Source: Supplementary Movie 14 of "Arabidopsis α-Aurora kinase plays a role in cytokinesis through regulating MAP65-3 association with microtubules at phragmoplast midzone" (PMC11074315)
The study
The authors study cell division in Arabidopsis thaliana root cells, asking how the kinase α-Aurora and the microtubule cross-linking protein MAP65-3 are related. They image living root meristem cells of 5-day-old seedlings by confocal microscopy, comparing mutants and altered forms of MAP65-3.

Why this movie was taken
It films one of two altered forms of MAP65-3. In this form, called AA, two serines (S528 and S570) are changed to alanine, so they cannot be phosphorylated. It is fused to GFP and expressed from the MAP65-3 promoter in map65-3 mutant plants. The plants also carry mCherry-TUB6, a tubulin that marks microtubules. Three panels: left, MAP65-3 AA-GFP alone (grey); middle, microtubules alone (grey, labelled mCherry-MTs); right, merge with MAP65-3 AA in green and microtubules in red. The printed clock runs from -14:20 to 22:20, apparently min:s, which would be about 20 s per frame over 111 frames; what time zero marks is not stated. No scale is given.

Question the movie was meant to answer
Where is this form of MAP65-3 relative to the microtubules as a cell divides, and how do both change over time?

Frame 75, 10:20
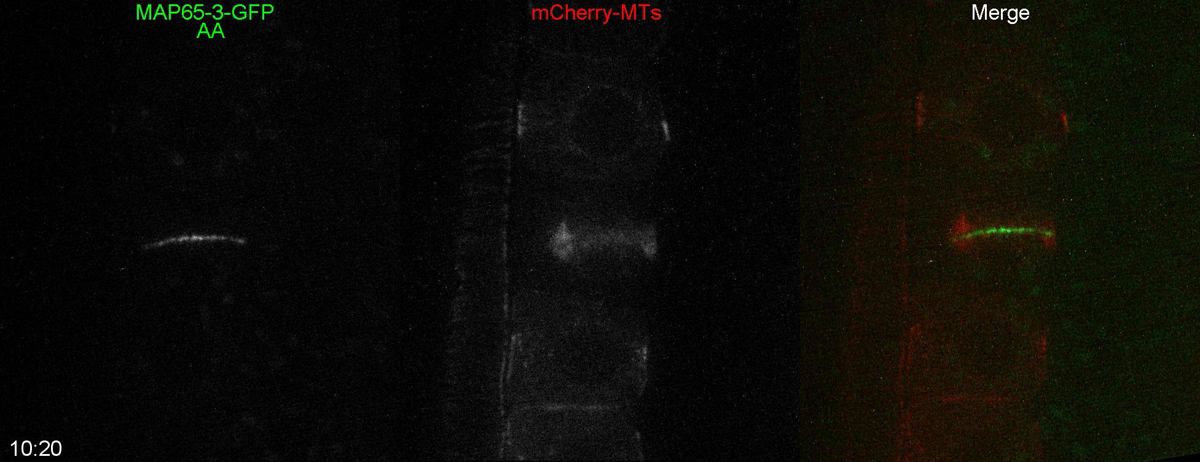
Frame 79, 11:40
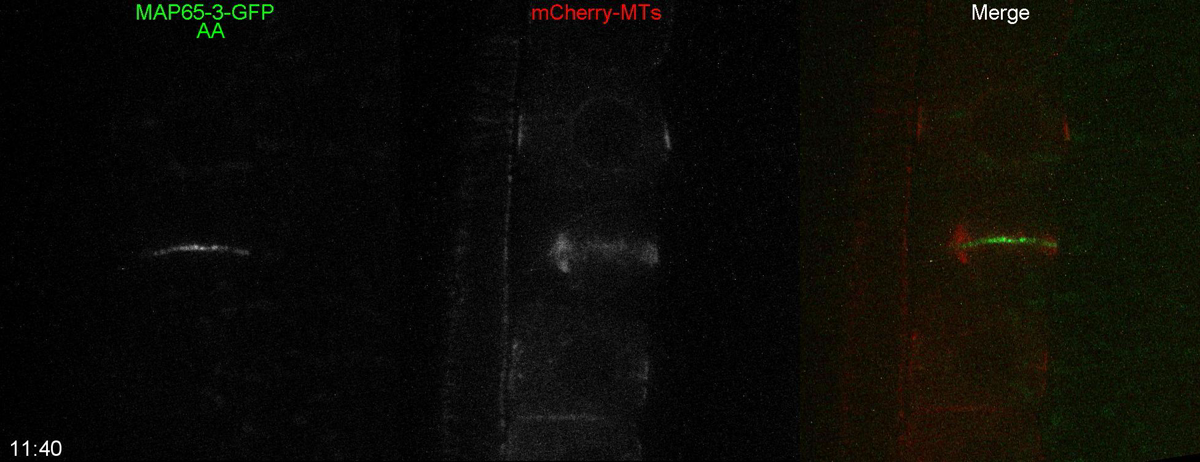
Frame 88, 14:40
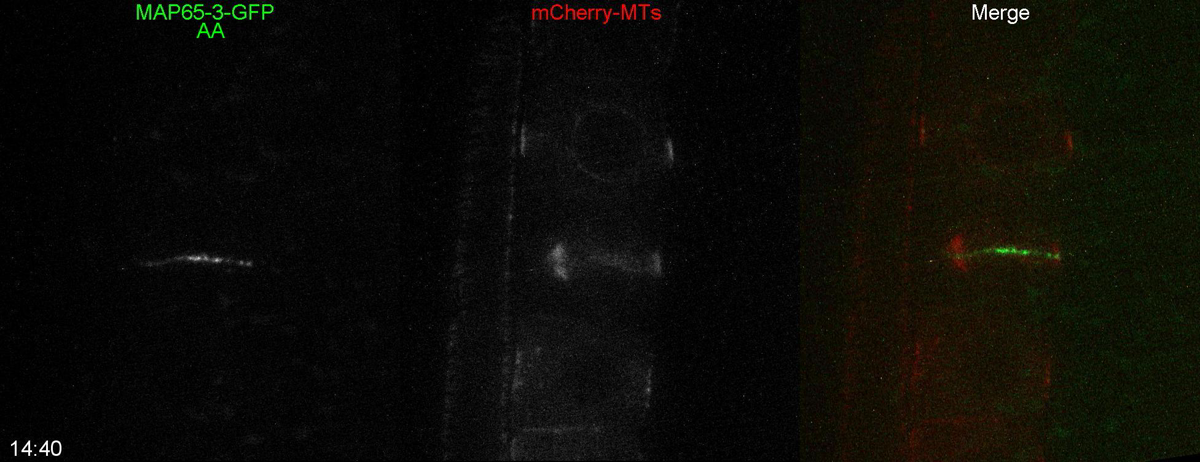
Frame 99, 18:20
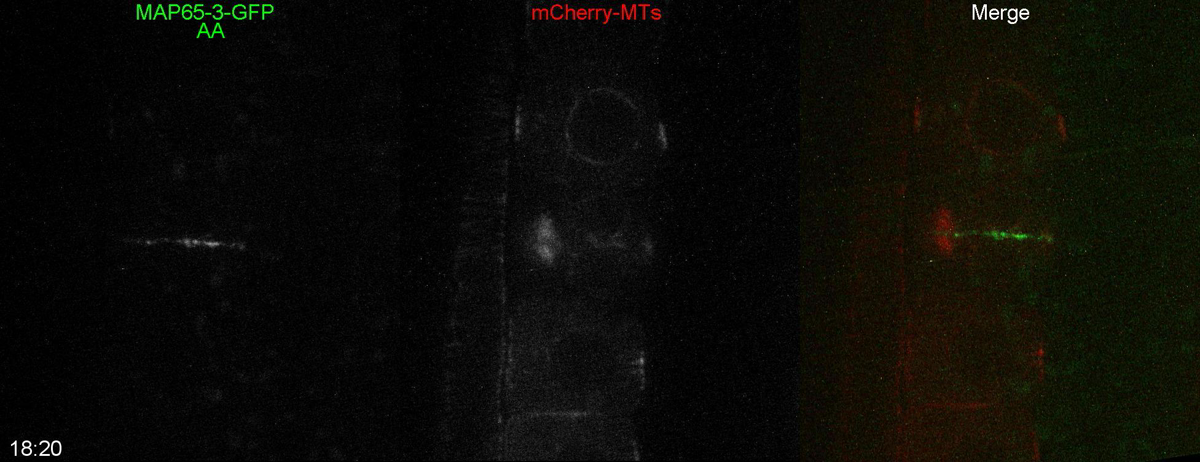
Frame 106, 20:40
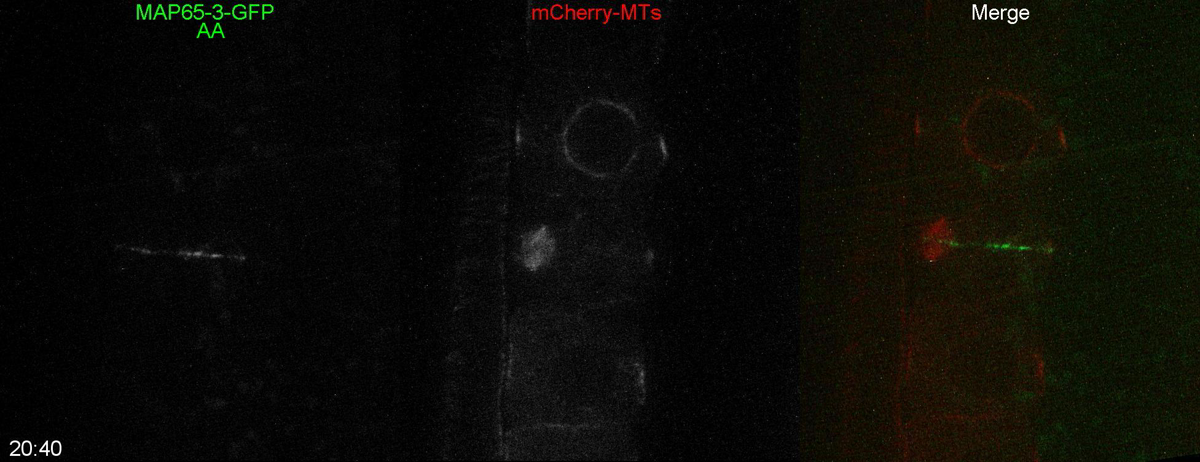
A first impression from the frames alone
Tubulin clears first just behind the leading edge, while an island under the bright AA stretch survives longer. Seen in frames: from about 13:00 a tubulin-poor gap opens next to the leading wings, while a faint tubulin haze remains further in, roughly where AA is brightest, until about 19:00 to 20:00. If loss followed age alone, the older middle should clear before the younger zone behind the edge. Inference: retained AA may locally protect overlaps from disassembly, so that clearing order follows cross-linker density rather than age. A contoured plate leaving the optical section is an alternative.

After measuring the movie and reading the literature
Microtubules linger in a central island during cytokinesis
In one dividing root cell whose microtubule cross-linker cannot be phosphorylated by Aurora kinase, microtubules just behind the growing edge disappeared before the older ones in the middle, and two Aurora-mutant cells showed a similar but shorter-lived central island; why it survives is untested.

A plant cell builds its dividing wall with the phragmoplast, a microtubule disk that becomes a ring as it grows outward and normally clears from the inside. The reader noticed that in a cell with non-phosphorylatable MAP65-3 (AA), clearing began just behind the leading edge and left the middle for last, and proposed that AA density sets the order.

The order is real in this one cell. The island exceeds the gap on each side in 20 of 20 frames from 82 to 101, the reversal begins near frame 70, and the island outlasts the left gap by about 3-5 minutes. Bleaching and GFP bleed-through do not explain it.

The proposed rule is not established. AA-lifetime correlation is 0.55-0.80 in the later window, but under a null that respects spatial smoothness only 1 of 5 thresholds passes 0.05, and none in the earlier window. AA is almost inseparable from distance to the edge (0.92). The strongest MAP65-3/tubulin relation is in phospho-mimic DD, so matching of the two is general. The AA test also depends on correcting a 10-pixel offset between the printed panels and the merge, present only in this movie.

Across movies, one cell each, a central island appears in 2 of 2 Aurora-mutant cells: S10, on the MAP65-3 peak, and S2, with no MAP65-3-GFP. Both are transient, and S10's overall clearing order is nearly flat (-0.17 to +0.25). In the control (S9) and DD (S15) the middle clears earlier, -0.64 to -0.82 and -0.10 to -0.57, against +0.57 to +0.69 for AA. S15 tracks less well and has local bumps overlapping S14's. S1 shifts focus.

The paper holds part of this. Fig. 6h shows the retained AA, the Discussion proposes restricted internal depolymerisation, and the Peer Review File points to residual central microtubules. Supplementary Fig. S5a shows an uncommented tubulin island in a fixed aur1 aur2 cell, and Fig. 7b a faint remnant; Fig. 5b shows none obvious. I found no statement of the gap-first order there or in searches.

Seen: an inverted clearing order in one AA cell, with transient islands in two Aurora-mutant cells. Untested: cause. Retained MAP65-3 protecting old overlaps is my best guess (45%), with slow central turnover carrying AA along close behind (35%). AA remains after nearly all tubulin is lost, so AA alone is not sufficient. A decisive test needs two-colour z-stacks in many cells and local release of MAP65-3.

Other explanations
1. Reverse causation or common cause (35%): central microtubules turn over slowly for another reason and carry bound AA. For: MAP65-3 and tubulin correlate most strongly in DD; S9 has an early matching bump at x~205, frames 46-60. Against: AA outlasts tubulin. Not excluded.
2. Section or plate-curvature effect as sole cause (10%): for: single plane, one-sided expansion, out-of-focus haze in S9, S15 and S1. Against: island is narrow and lies on the in-focus AA line, and similar geometry occurs in S10, S2 and fixed Fig. S5a. No two-colour z-stack, so untested.
3. Chance bundle density in single cells (8%): for: S15 has local bumps of prominence 0.04-0.09, overlapping S14's 0.03-0.12; S10's position test is near zero; Fig. 5b aur1 aur2 shows no obvious island. Against: order in S14 is opposite to S9.
4. GFP bleed-through (2%): contradicted by heights and ratio and by S2, which has no MAP65-3-GFP.

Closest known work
Nearest, opened: PMC11074315 (source). Same: retained MAP65-3 with residual central microtubules, proposed internal over-stabilisation, and an uncommented island in Fig. S5a. Left as new: only the gap-first clearing order and its timing, in 1 AA cell.
PMC10355833 (opened passages): microtubules disassemble in the inner lagging zone; in sac9-3 MAP65-3 is mislocalised to an inner domain with branching. No tubulin island in passages read.
PMC6747500 (opened passages; review): depolymerisation from the central lagging zone; phosphorylation triggers MAP65 detachment. The expected order, not the exception.
PMC7866812 (search abstract only): katanin mutant; timely disappearance of phragmoplast microtubules involves katanin.
PMC6421500 (search abstract only): MAP phosphorylation review. Smertenko 2006 and Sasabe 2006 seen only as citations.

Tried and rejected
Density-predicts-lifetime as a firm result: rejected. My first column test (rho 0.72-0.75, P 0.003-0.005) ignored spatial smoothness and position; the stricter test weakens it, and DD gives a stronger relation.
Panels as printed give no relation in S14; traced to the 10 px offset.
S10 column test not significant by plain rank test; shift-null p 0.04-0.67.
S9 partial correlation given position is positive (0.26-0.64), again showing the relation is generic.
Registration: whole-frame phase correlation failed for S10 and S15, column tracking lost S10, replaced; S15 keeps a jump near frame 60 and loses its left wing, so its numbers are supportive only. First S2 crop missed the plate, redone.
Bleaching and bleed-through rejected.
Source text was read alongside registration, before the control measurements were finished.

